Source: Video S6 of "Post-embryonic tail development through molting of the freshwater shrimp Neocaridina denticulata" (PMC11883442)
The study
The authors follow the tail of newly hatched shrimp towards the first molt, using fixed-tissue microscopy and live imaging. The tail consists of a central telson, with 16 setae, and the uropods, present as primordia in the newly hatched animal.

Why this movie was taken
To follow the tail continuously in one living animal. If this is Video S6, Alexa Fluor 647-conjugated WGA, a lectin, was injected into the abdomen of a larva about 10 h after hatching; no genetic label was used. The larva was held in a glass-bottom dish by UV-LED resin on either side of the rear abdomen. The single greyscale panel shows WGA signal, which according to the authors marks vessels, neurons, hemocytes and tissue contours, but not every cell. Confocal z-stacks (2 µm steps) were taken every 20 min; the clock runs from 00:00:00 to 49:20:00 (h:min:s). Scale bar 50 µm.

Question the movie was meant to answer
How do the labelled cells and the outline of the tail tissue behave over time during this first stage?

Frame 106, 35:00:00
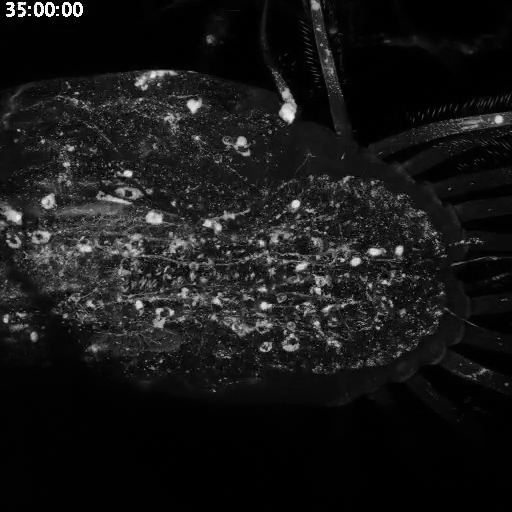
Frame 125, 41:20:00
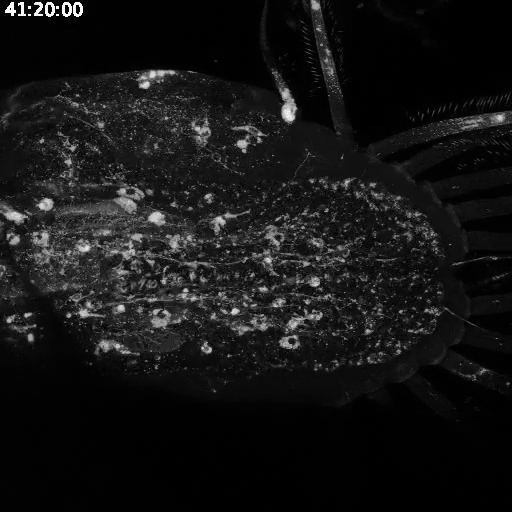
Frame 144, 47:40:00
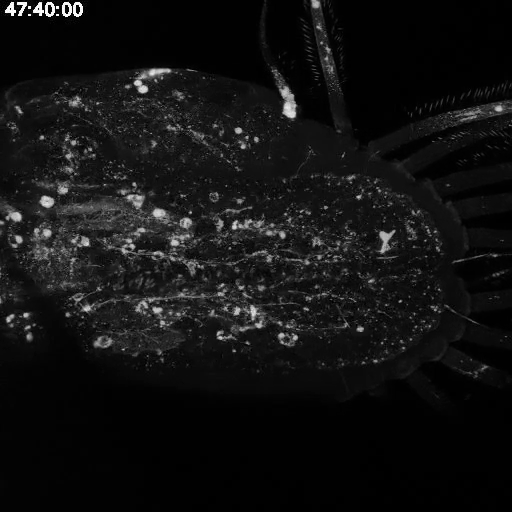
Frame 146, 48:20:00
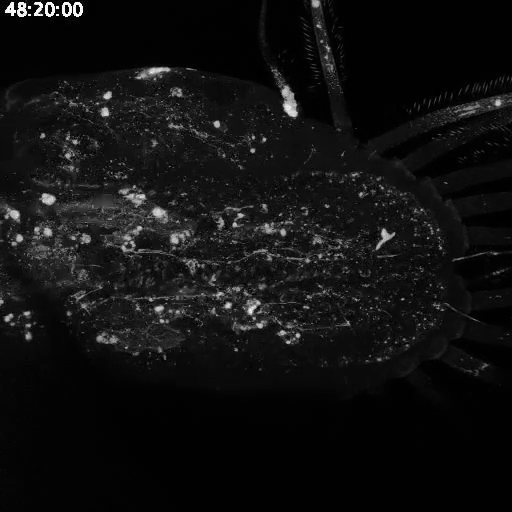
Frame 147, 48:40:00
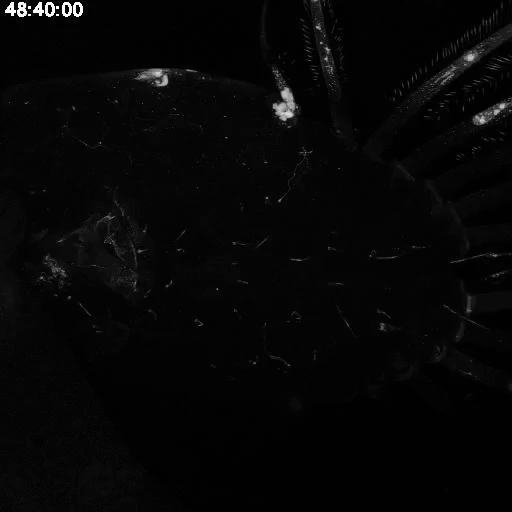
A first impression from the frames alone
The forked thread points toward the tip of the retracting curved branch, so the two may be parts of one sense organ. Seen: early on, the curved branch runs toward the lateral setae. Its tip then moves inward with the tissue while the forked thread becomes visible, anchored on the cuticle in that sector. In the shed cuticle the thread is about 50 µm long. Its inner end, extended by eye, heads roughly to where the branch tip lay before the molt. Known: arthropod sensilla can keep a dendritic connection and sheath to the old cuticle after apolysis, and the sheath is shed at ecdysis. Inference: the branch may be the living neurite and the thread its sheath, paid out as the tissue retreats, so the organ could still sense through the gap. The notes treat the two as separate structures.

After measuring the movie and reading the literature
Shed thread and nerve branch: link unproven
A fine forked thread left in a baby shrimp's shed skin points only loosely toward a retreating nerve-like branch, and the movie cannot show that the two belong to one sense organ; in a second animal the matching branch runs to a neighbouring bristle instead.

When a crustacean prepares to molt, living tissue pulls away from the old cuticle. The first reader saw a forked thread in that gap and a curved, nerve-like branch retreating with the tissue, and proposed that they are sheath and neurite of one sense organ.

What decides this cannot be run here: the z-stacks and a neural label are missing, and my strictest path test does not settle it.

What is seen, for one thread in one animal: the forked head appears by frames 26-37 and stays fixed with the old cuticle, which drifts at most about 2 px. The retreating tissue uncovers 14 µm of thread at frames 30-35 and 36-40 µm at 110-130. In the shed cuticle the thread measures 48 µm, so some 8-18 µm lay in or over the tissue. The branch tip moves inward meanwhile. The thread's inner end lies 12 µm from the earliest tip position and 33 µm from the last, which its extension misses by 21 µm. The pointing is loose.

Does the branch serve something else? In the second WGA movie, a line runs from the most proximal seta into the tissue along a similar curve on 2 of 2 sides in the first frames (p ≤ 0.002), as in Fig. S3. Later it fades to control level in most windows. In the main movie a faint line takes that course, and shifted-path controls favoured it (z 1.8-3.6). Against 600 shifted, rotated and flipped copies, however, it passes in only 1 of 4 windows (p 0.10, 0.09, 0.15, 0.02). A curved path from the fork's stem to the branch scores similarly in frames 34-47 (p 0.047, 0.053), but not in frames 57-66 (0.34), and a straight early path does not (0.57). I therefore lean to two structures, about 65%, on the second animal's anatomy and the growing misalignment, and leave one organ at 20% and a shared nerve at 15%.

The thread itself is probably extracellular material shed with the cuticle. A dendritic sheath of some sensillum is my first choice, since a strand from the tissue edge into a terminal seta is also left in the exuvia; a gland-duct lining is the main rival. Neither identity, nor sensing through the gap, is tested.

All four main figures and Figs S2, S3 and S5 were viewed; none points out this thread. The nearest paper opened describes isopod tendon fibres crossing the ecdysal space. Shed sheaths are established arthropod knowledge, so interest is low.

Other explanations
One organ, thread = sheath of the branch (first reader): about 20%. For: 11.8 µm from the earliest tip; straight extrapolations of stem and seta line converge near (268,200) (my reading of); curved stem-to-branch path p 0.047 and 0.053. Against: p 0.34 in frames 57-66 and 0.57 early; 18-21 µm sideways miss from frame 34 on; matching branch in mmc6 goes to seta 1.

Two sensilla sharing one lateral nerve: about 15%. Same convergence evidence; the projection cannot separate it.

Identity of the thread, a separate question: sheath 45% (of any sensillum); cuticular lining of a gland duct 25% (for: such linings are shed and WGA binds chitin-related sugars, established knowledge; inner knob; many short rods elsewhere in the exuvia; against: forked outer end, no gland seen); tendon or intracuticular fibre 15% (for: such fibres span the ecdysal space in isopods; against: those are massive parallel arrays at muscles); hemocyte process or debris 10% (for: wandering cells in the gap, Fig. S5; against: no cell body, fixed in place over many hours); artefact 5% (drift at most about 2 px).

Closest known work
PMC3335404 (opened in passages) is the nearest: in premolt isopods fibres run from tendon cells through new cuticle and ecdysal space into the detached cuticle and likely anchor it until exuviation. Same: a strand tying tissue to the old cuticle. Differs: parallel tendon arrays in fixed TEM, not a single strand, not live.

PMC11883442 (source): same movie; nerves reaching setae stated, thread not mentioned in what I read.

PMC8567564 (opened in passages): molting pores in sensilla; no gap-crossing strand.

PMC11822369 (opened in passages): isopod antenna regeneration; nothing on sheaths in the passages returned.

PMC9855149 (search result only): insect dendrite sheath joined to the hair base; no molt. PMC12334163, PMC5079749 (search results only): Parhyale live imaging; not checked.

Left as new: one live example of a single ~48 µm strand uncovered during premolt and shed, identity unknown. Shed dendritic sheaths are established arthropod knowledge.

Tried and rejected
Minimum-cost paths from the branch tip: favoured the seta early, then the fork, biased by the visible stem. Row-by-row ridge peaks: too many texture peaks inside the tissue to follow the stem. Sideways-shift z scores: too lenient; the stricter copies of a check removed most of the apparent support for the seta path in the main movie. Mirror-image thread: a curved strand in the lower half of the exuvia near (265,325)-(293,365) could not be matched to a fork before the molt. Fork in mmc6: only static dots near (192,187) and (195,453). Contrast along a fixed line for the terminal-seta strand: uneven, because the strand shifts sideways; that strand rests on the images of a check.

